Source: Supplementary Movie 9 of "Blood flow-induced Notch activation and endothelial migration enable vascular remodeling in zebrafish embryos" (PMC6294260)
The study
The authors image living zebrafish embryos to ask how the intersegmental vessels (ISVs) of the trunk, all arterial and without blood flow at first, become a network of arteries and veins. An ISV starts to become a vein when a venous sprout joins it and connects it to the posterior cardinal vein. They test the roles of blood flow, endothelial cell migration and Notch signaling.

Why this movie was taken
To follow Notch signaling in the vessels during remodeling. Time-lapse of Tg(Tp1:d2GFP; fli1a:lifeactCherry) embryos; no treatment is stated. Destabilized GFP (d2GFP), driven by 12 Notch-responsive CSL elements, reports Notch signaling; lifeactCherry marks all endothelial cells. Left panel: merge, d2GFP green and lifeactCherry magenta. Middle: d2GFP alone, inverted grey. Right: lifeactCherry alone, inverted grey. Lateral view, anterior to the left. Red arrows mark arterial ISVs; a green arrow marks a venous sprout. The printed clock runs from 30 to 44 hpf (hours post-fertilization). The frame interval is not stated and no scale bar is visible in the frames seen.

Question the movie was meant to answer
Where and when does the Notch reporter signal change in the trunk vessels during remodeling, and how do venous sprouts behave near the ISVs?

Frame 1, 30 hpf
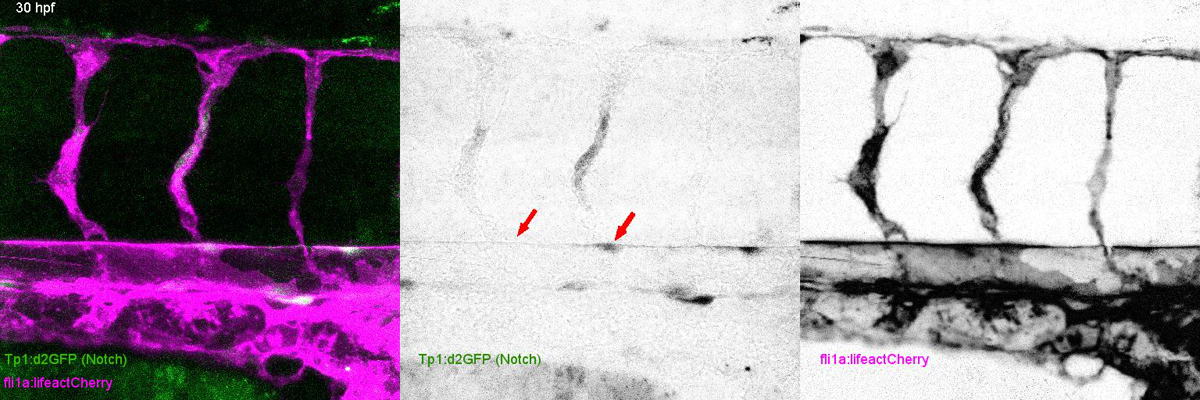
The trunk circulation here is still an all-arterial scaffold. Three intersegmental vessels (ISVs) climb from the dorsal aorta between the somites and join dorsally in the forming longitudinal anastomotic vessel, while the posterior cardinal vein and its looped plexus lie beneath the aorta. Endothelial cells, outlined by lifeactCherry, form each ISV; its thin stretches and local swellings suggest that lumens are still incomplete. Fine streaks along the anterior aorta probably are labelled blood cells caught in motion, so the aorta seems to be carrying blood already.

In other work, Notch activity supports arterial identity, and venous sprouts later connect to some ISVs, which can then become veins. The movie asks whether Notch signaling differs between ISVs before or after that contact. Because d2GFP is degraded within hours, its level reports fairly recent Notch activity, with a lag.

At 30 hpf Notch activity is already uneven. The middle ISV carries the clearest Tp1 signal, the anterior one is weaker, and the posterior one has almost none despite being present in the endothelial channel. Scattered cells in the aortic walls also signal, including one near the middle ISV's base. A strand from the posterior ISV's base crosses the side of the aorta toward the vein; it could be an early venous sprout or the ISV's own root, and this single frame cannot tell which.

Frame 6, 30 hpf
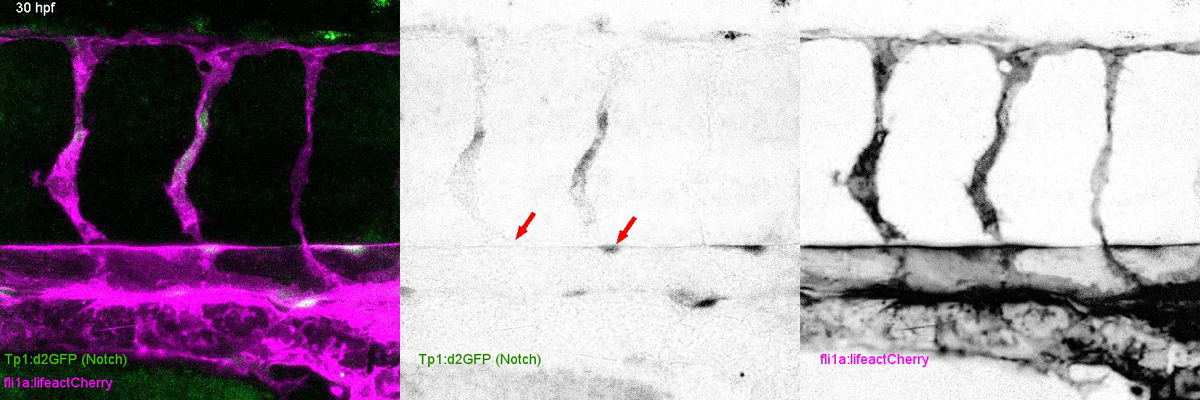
The posterior ISV is consolidating a link toward the posterior cardinal vein. At its base, the thin strand with a ragged lower end has thickened within the same clock hour into a continuous band that slants across the side of the aorta and flares into the strongly labelled venous region. This favours a venous connection over a simple aortic root, though overlap in this lateral view could hide an attachment to the aorta. Endothelial cells probably spread along the strand and strengthen their junctions there; lifeactCherry shows neither junctions nor an open lumen.

The posterior ISV was almost free of Tp1 signal before the strand thickened and remains so. Because the strand was already present at the start, this cannot show whether low Notch came before first contact. The two neighbouring ISVs, marked as arterial, keep their signal, as do scattered aortic wall cells, with no clear change in Notch activity. Short protrusions on these ISVs come and go, so their cells are still exploring.

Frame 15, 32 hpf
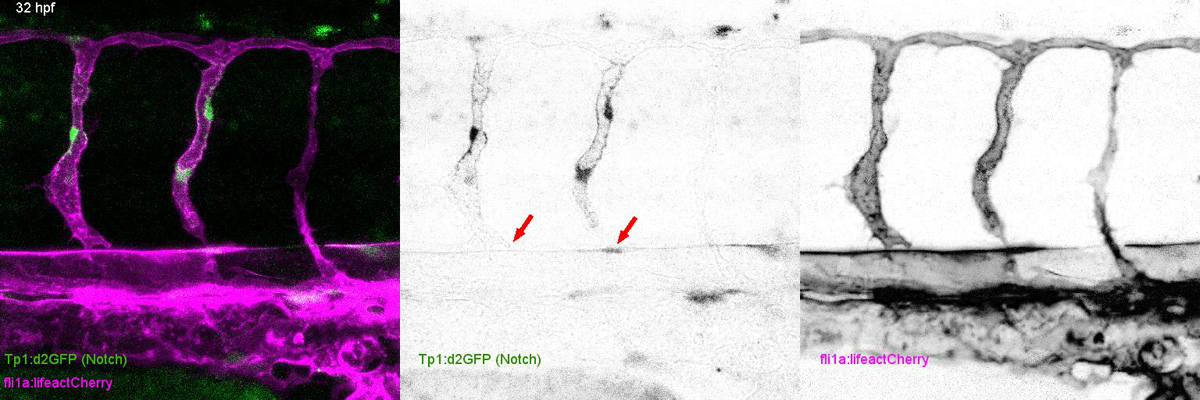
The two arterial ISVs have probably opened lumens, nearly together and within about ten minutes at 32 hpf. Their diffuse Tp1 signal resolves into compact cell bodies joined by thin wall outlines, while lifeactCherry becomes more even along both tubes. An expanding lumen would press cytoplasm into a thin shell and leave d2GFP densest around nuclei. That redistribution could explain the middle ISV, whose overall signal hardly changes, but the anterior ISV's total signal also rises, so Notch activity is probably increasing there. Brief streaks in the aorta from the end of the 31st hour onward are probably blood cells driven past the ISV roots; flow inside the ISVs is not visible.

In the posterior ISV, the actin-rich segment from the venous side has climbed past the aortic roof toward the pale mid-vessel swelling. Venous-derived cells are probably migrating dorsally into or along the ISV, though actin strengthening in resident cells could look similar. This ISV still shows almost no Tp1 signal.

On the aortic floor, a Tp1-positive cell rounds up around 31 hpf, then its signal splits into two adjoining lobes, spreads and fades. This suggests division, although the two lobes soon become hard to separate.

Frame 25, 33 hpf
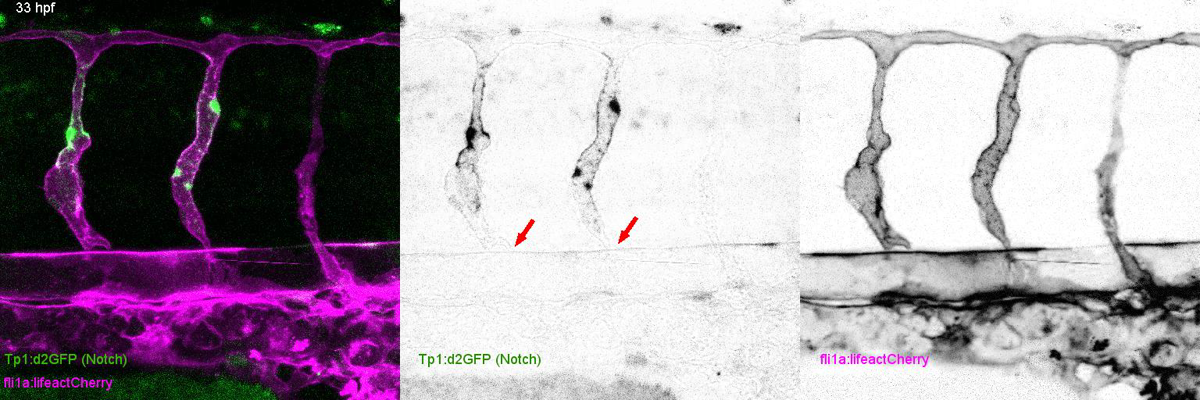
Endothelial cells in the posterior ISV are moving dorsally as a train. Their unequal lifeactCherry levels act as natural markers: the strongly labelled segment climbs to mid-vessel, while the pale segment shifts from mid-vessel into the dorsal half, replacing brighter endothelium there. This ordered displacement favours migration over the local actin strengthening I left open. Cells from the venous side probably follow the original ISV cells toward the dorsal vessel. The lower segment also broadens, with darker edges around a paler interior, so a lumen may be opening. Tp1 stays nearly absent throughout.

The two arterial ISVs diverge from it. Within about 1.5 hours of the probable lumen opening, the anterior ISV's Tp1 signal nearly doubles, while the middle one gains only slightly, so Notch activity is rising chiefly in the anterior vessel. In the middle one, a band-like Tp1-positive cell resolves into two bodies on opposite walls, suggesting division, although cytoplasm displaced around a lumen could look similar. The anterior ISV balloons above its base.

In the aorta, Tp1 fades in the floor cell and the one beneath the middle ISV, through reporter decay, thinning or movement of the cells. Streaks along the aorta show that blood cells keep moving past the ISV roots.

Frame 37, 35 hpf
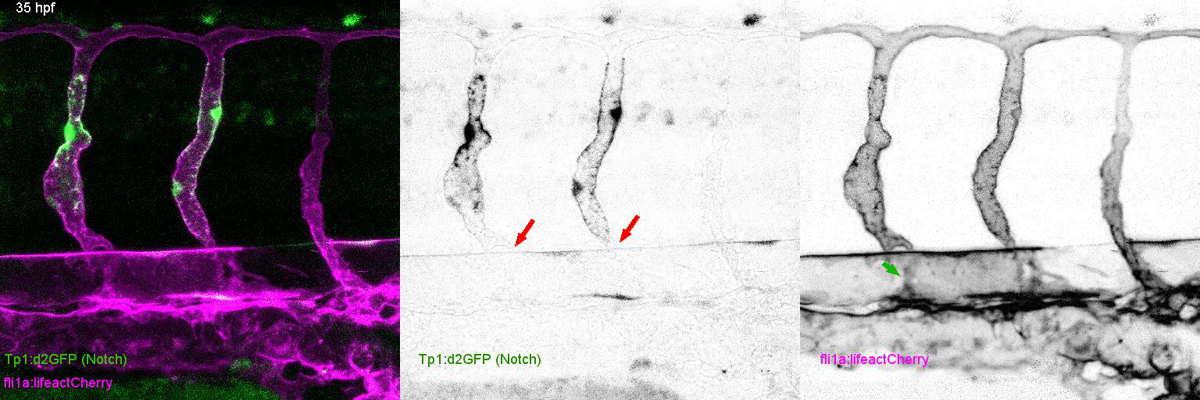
A new venous sprout is rising toward the anterior ISV, one already Notch-active. Around 35 hpf the arrowed lifeactCherry strand lengthens dorsally from the venous side across the aorta, nearing the ISV's root. The anterior vessel's signal therefore precedes any clear contact with this sprout. A similar looped column persists beneath the middle ISV; it could be another sprout or overlapping aortic wall cells.

Tp1 now marks both arterial ISVs more strongly, through the dorsal half of the anterior vessel and more clearly toward the root of the middle one. Overall signal rises by about a quarter in each, so Notch signaling has probably strengthened, though cells carrying the reporter could also be rearranging. The middle ISV's compact cell bodies shift slightly toward the aorta, and only one lower body is now distinct, which weakens my earlier suggestion of division.

In the posterior ISV, the lower half becomes an even tube with dark edges, supporting lumen opening, and Tp1 remains nearly absent. An elongated aortic floor cell gains Notch signal.

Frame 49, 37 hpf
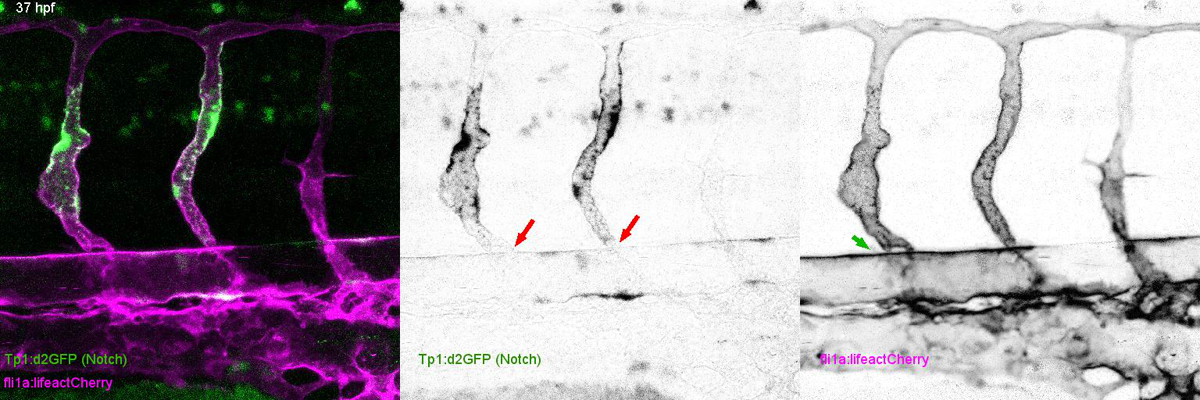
The venous sprout near the anterior ISV has climbed to that vessel's root while the ISV keeps its Notch activity. The arrowed tip rises steadily from the aorta's flank to its roof, but the strand is faint and I cannot tell whether it has joined the ISV. Tp1 does not drop as it arrives. In the middle ISV the upper Notch-positive cell darkens and elongates and more wall is lined with reporter, so signaling is probably still rising. The column beneath it becomes an oblique strand with a dense foot near the vein, making a second sprout somewhat more likely, though an aortic cell edge remains possible.

The posterior ISV stays almost free of Tp1. Its strongly labelled segment keeps advancing until about 37 hpf, reaching well into the dorsal half, then its front falls back toward mid-vessel. There the segment has extended fine lateral protrusions since about 36 hpf. The following cells probably retract their leading part and explore sideways instead, while the thin, pale endothelium ahead is stretched or has lost lumen volume.

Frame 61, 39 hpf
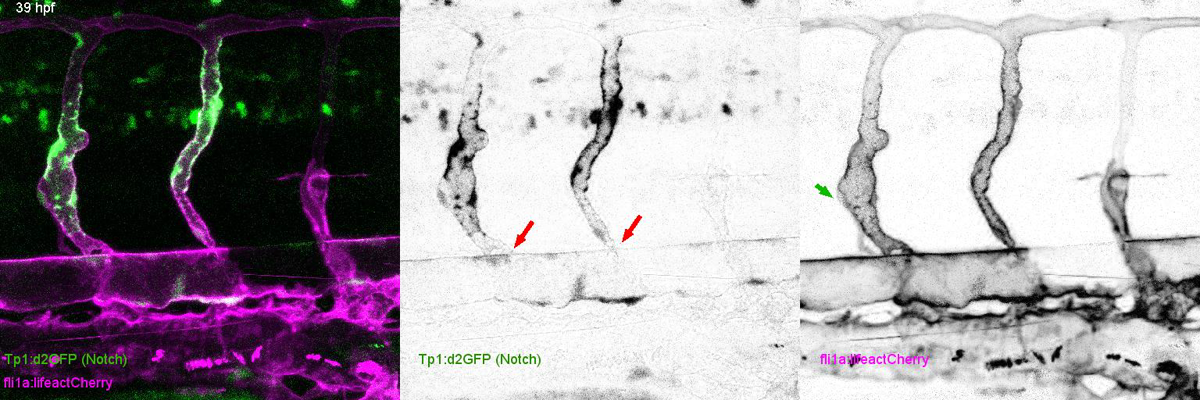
The venous sprout now climbs along the Notch-active anterior ISV. Its arrowed tip leaves the aortic roof around 38 hpf and follows the vessel's anterior flank to the lower swelling by 39 hpf, fastest in the last hour. Its cells probably use the artery as a track; a lumenal connection cannot be judged. Tp1 does not fall beside them. It lines more of both arterial ISVs, particularly the middle one, so Notch signaling is probably still rising. The aortic roof at the anterior ISV's root also begins to signal.

The posterior ISV stays nearly Tp1-free. Its ragged anterior protrusions retract, then a fine process extends opposite the persistent posterior one. Below them, actin-rich edges enclose a pale space by 39 hpf, suggesting cells rearranging around a lumen or a small loop between two strands.

Beneath the middle ISV, the oblique strand breaks into a short stub and a separate foot, making my suggested second sprout less likely than an aortic cell edge. Brief streaks in the aorta and vein, with changing dark bodies ventrally, probably are labelled circulating cells; none resolves within an ISV.

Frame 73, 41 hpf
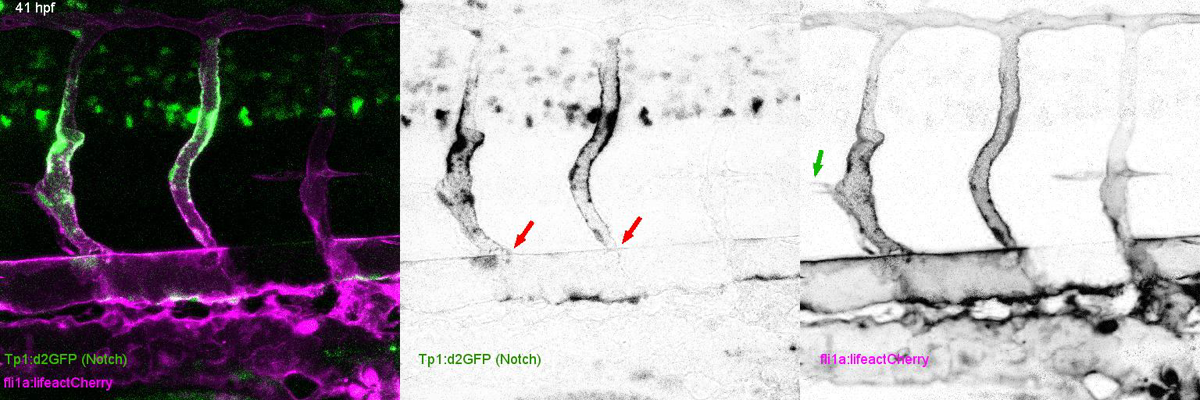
The venous sprout is turning away from the anterior ISV instead of clearly merging with it. Its arrowed tip stays against the vessel's anterior flank through 40 hpf, then around 41 hpf sends a thin process anteriorly, level with the posterior ISV's lateral processes. This shared level is probably the horizontal myoseptum, where, in other work, sprouts that disconnect from arterial ISVs form parachordal lymphatic precursors (PMC6737902). The ISV stays Notch-active, although a connection hidden behind the swelling cannot be excluded; in that work most future arterial ISVs were transiently joined to a sprout.

The posterior ISV's pale enclosed space disappears by about 40 hpf as its posterior actin-rich edge fades, leaving a broad, more even segment. A small loop probably resolved into one tube, or the cells flattened around a lumen. The anterior process lengthens again while the posterior one persists, so these may be lymphatic-fated cells leaving the vessel, beyond the simple exploration I suggested. Tp1 remains nearly absent.

Notch activity levels off in the middle ISV but still gains modestly in the anterior one, where the reporter becomes clearer toward the root and in the aortic roof beneath it. Streaks recur in the aorta, supporting circulation there.

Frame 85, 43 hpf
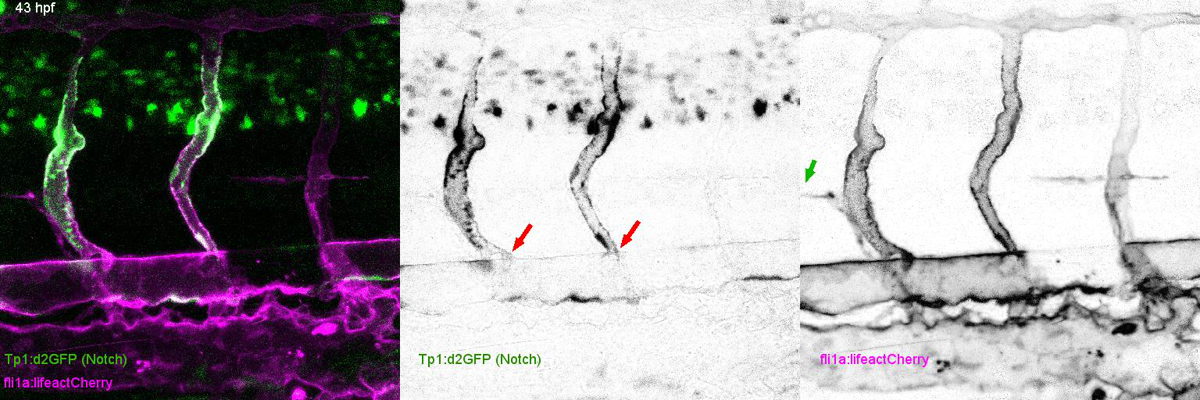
The venous sprout leaves the anterior ISV without turning it into a vein. Its tip moves farther anteriorly at the level of the probable horizontal myoseptum, while its trailing part narrows into a strand distinct from the artery's flank by 43 hpf. The ISV beside it loses its lower bulge and becomes a smoother tube. Notch-active arterial endothelium outlined that bulge before the sprout arrived, so the artery itself has probably narrowed. Its Notch activity persists throughout, fitting a Notch-active ISV that stays arterial, though one encounter cannot show that Notch prevents connection.

In the middle ISV, a cell just above the aortic root strengthens its Tp1 signal from about 41 hpf, roughly doubling by 43 hpf. This cell was already faintly labelled and hardly moves, while the Notch-active cell higher in the vessel remains separate, so Notch is probably switching up locally instead of a labelled cell arriving. The aortic roof patch at the anterior ISV's root weakens late in the interval.

The nearly Tp1-free posterior ISV clears between dark edges above its base, supporting a lumen. Its lateral processes thin along the same level, consistent with lymphatic-fated cells spreading. Streaks in the aorta and ventrally in the vein continue, supporting circulation through both.

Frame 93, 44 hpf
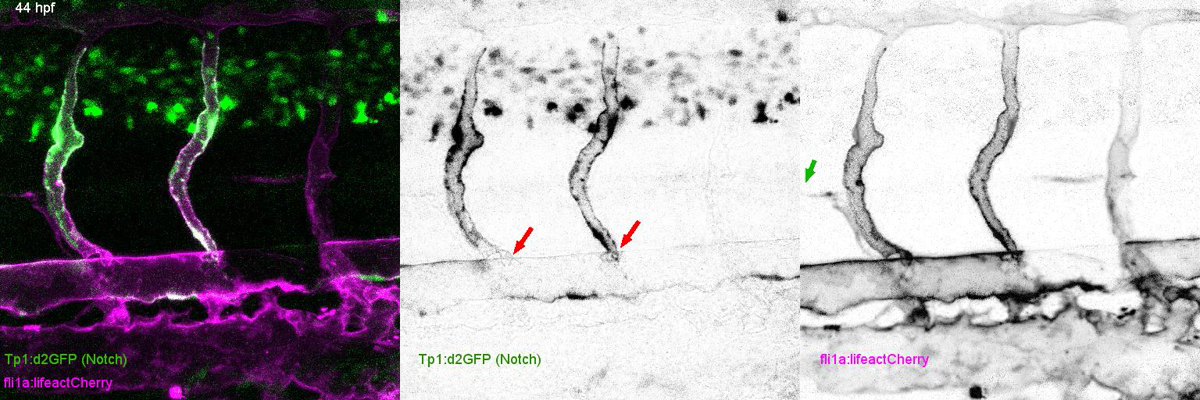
The network ends with its early Notch difference intact: both arterial ISVs still carry Tp1 signal to 44 hpf, and the vein-linked posterior ISV remains nearly free of it. That ISV lacked signal from the first frame, so low Notch preceded its remodeling here, but the movie cannot show that it caused the venous fate. Beside the anterior ISV, the sprout's trailing cells stay parallel to the artery as a distinct strand without visible loss of Notch activity, although a junction at its base cannot be excluded.

In the middle ISV, the cell near the aortic root keeps gaining Tp1 signal without moving, by about half since 43 hpf, and the reporter now outlines the junction with the aorta.

In the posterior ISV, the labelled segment resumes its dorsal advance, its front moving up by about an eighth of the vessel's height as paler wall takes its place below. Endothelium is probably again migrating away from the vein. The posterior lateral process retracts steadily to a stub, while the anterior one fades where it meets the vessel. These cells are probably withdrawing on one side and separating on the other, or leaving focus.

Compact labelled bodies appear late between aorta and vein, possibly blood-lineage cells. Aortic streaks continue, supporting circulation.

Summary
Trunk vessels remodel as venous-derived cells meet ISVs that already differ in Notch activity. At 30 hpf the middle ISV carries clear Tp1 signal, the anterior one weak signal and the posterior one almost none. The posterior ISV's link toward the posterior cardinal vein thickens within that hour. From 32 to 33 hpf its strongly labelled segment climbs while paler endothelium shifts dorsally, suggesting that venous-side cells follow or replace the original ISV cells. The front falls back to mid-vessel after about 37 hpf and advances again from 43 hpf.

Streaks suggest circulation in the aorta and vein from the first hour; flow within the ISVs was not resolved. The two arterial ISVs probably open lumens together at 32 hpf. Tp1 then rises steadily, levelling off near 40 hpf in the middle ISV and 42 hpf in the anterior one. A venous sprout rises toward the anterior ISV from about 35 hpf, reaches its root by 37 hpf and climbs its flank by 39 hpf. It then extends anteriorly from 41 hpf, probably along the horizontal myoseptum, while that artery stays Notch-active to 44 hpf.

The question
Partly answered. Notch activity differs between ISVs at 30 hpf, before the arrowed sprout approaches, then strengthens in both arterial ISVs and persists at 44 hpf. The posterior, vein-linked ISV stays nearly Tp1-free throughout. The arrowed sprout contacts or closely follows the Notch-active anterior ISV, then turns away without visible Tp1 loss (37, 41 and 44 hpf). Most of the rise follows lumen opening beside a perfused aorta, which fits flow raising Notch, yet the middle ISV was Notch-active beforehand. Other work finds that ISV Notch differences do not require flow (PMC6737902), so cause remains disputed. Early signal is not a fixed label: in a companion movie (Supplementary Movie 11), an ISV with Tp1 at 30 hpf loses it by 35 hpf as it becomes venous, while its arterial neighbours gain it. Here the posterior strand existed at the start, so low Notch before first contact is unproven, and overlap could hide a connection.

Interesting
A nearly stationary cell at the middle ISV's aortic root raises its Tp1 signal about threefold from 41 to 44 hpf, long after the vessel above. Local shear or contact with aortic cells may raise Notch there. The rise is clear; its cause is a guess. Stopping the heart at 40 hpf would test the role of flow.

Tp1-positive cells persist along the aortic floor from 37 to 44 hpf. Because blood stem cells arise from this floor in other work (PMC4998007), some may be hemogenic, or simply arterial. Confidence is low. A runx1 reporter and lineage tracing would distinguish them.

Tp1-positive cells outside the vessels, probably in the spinal cord, become numerous alongside the dorsal ISVs between 37 and 44 hpf. Neural progenitors may be raising Notch signaling, and could perhaps influence nearby vessels; in other work, ablating spinal radial glia causes venous ISVs to over-sprout (PMC5123865). The increase is clear, but a changing focal plane could contribute, and any vascular effect here is speculative. Full-depth imaging with a neural marker would check the rise; neural-specific Notch inhibition would test the effect on ISVs.

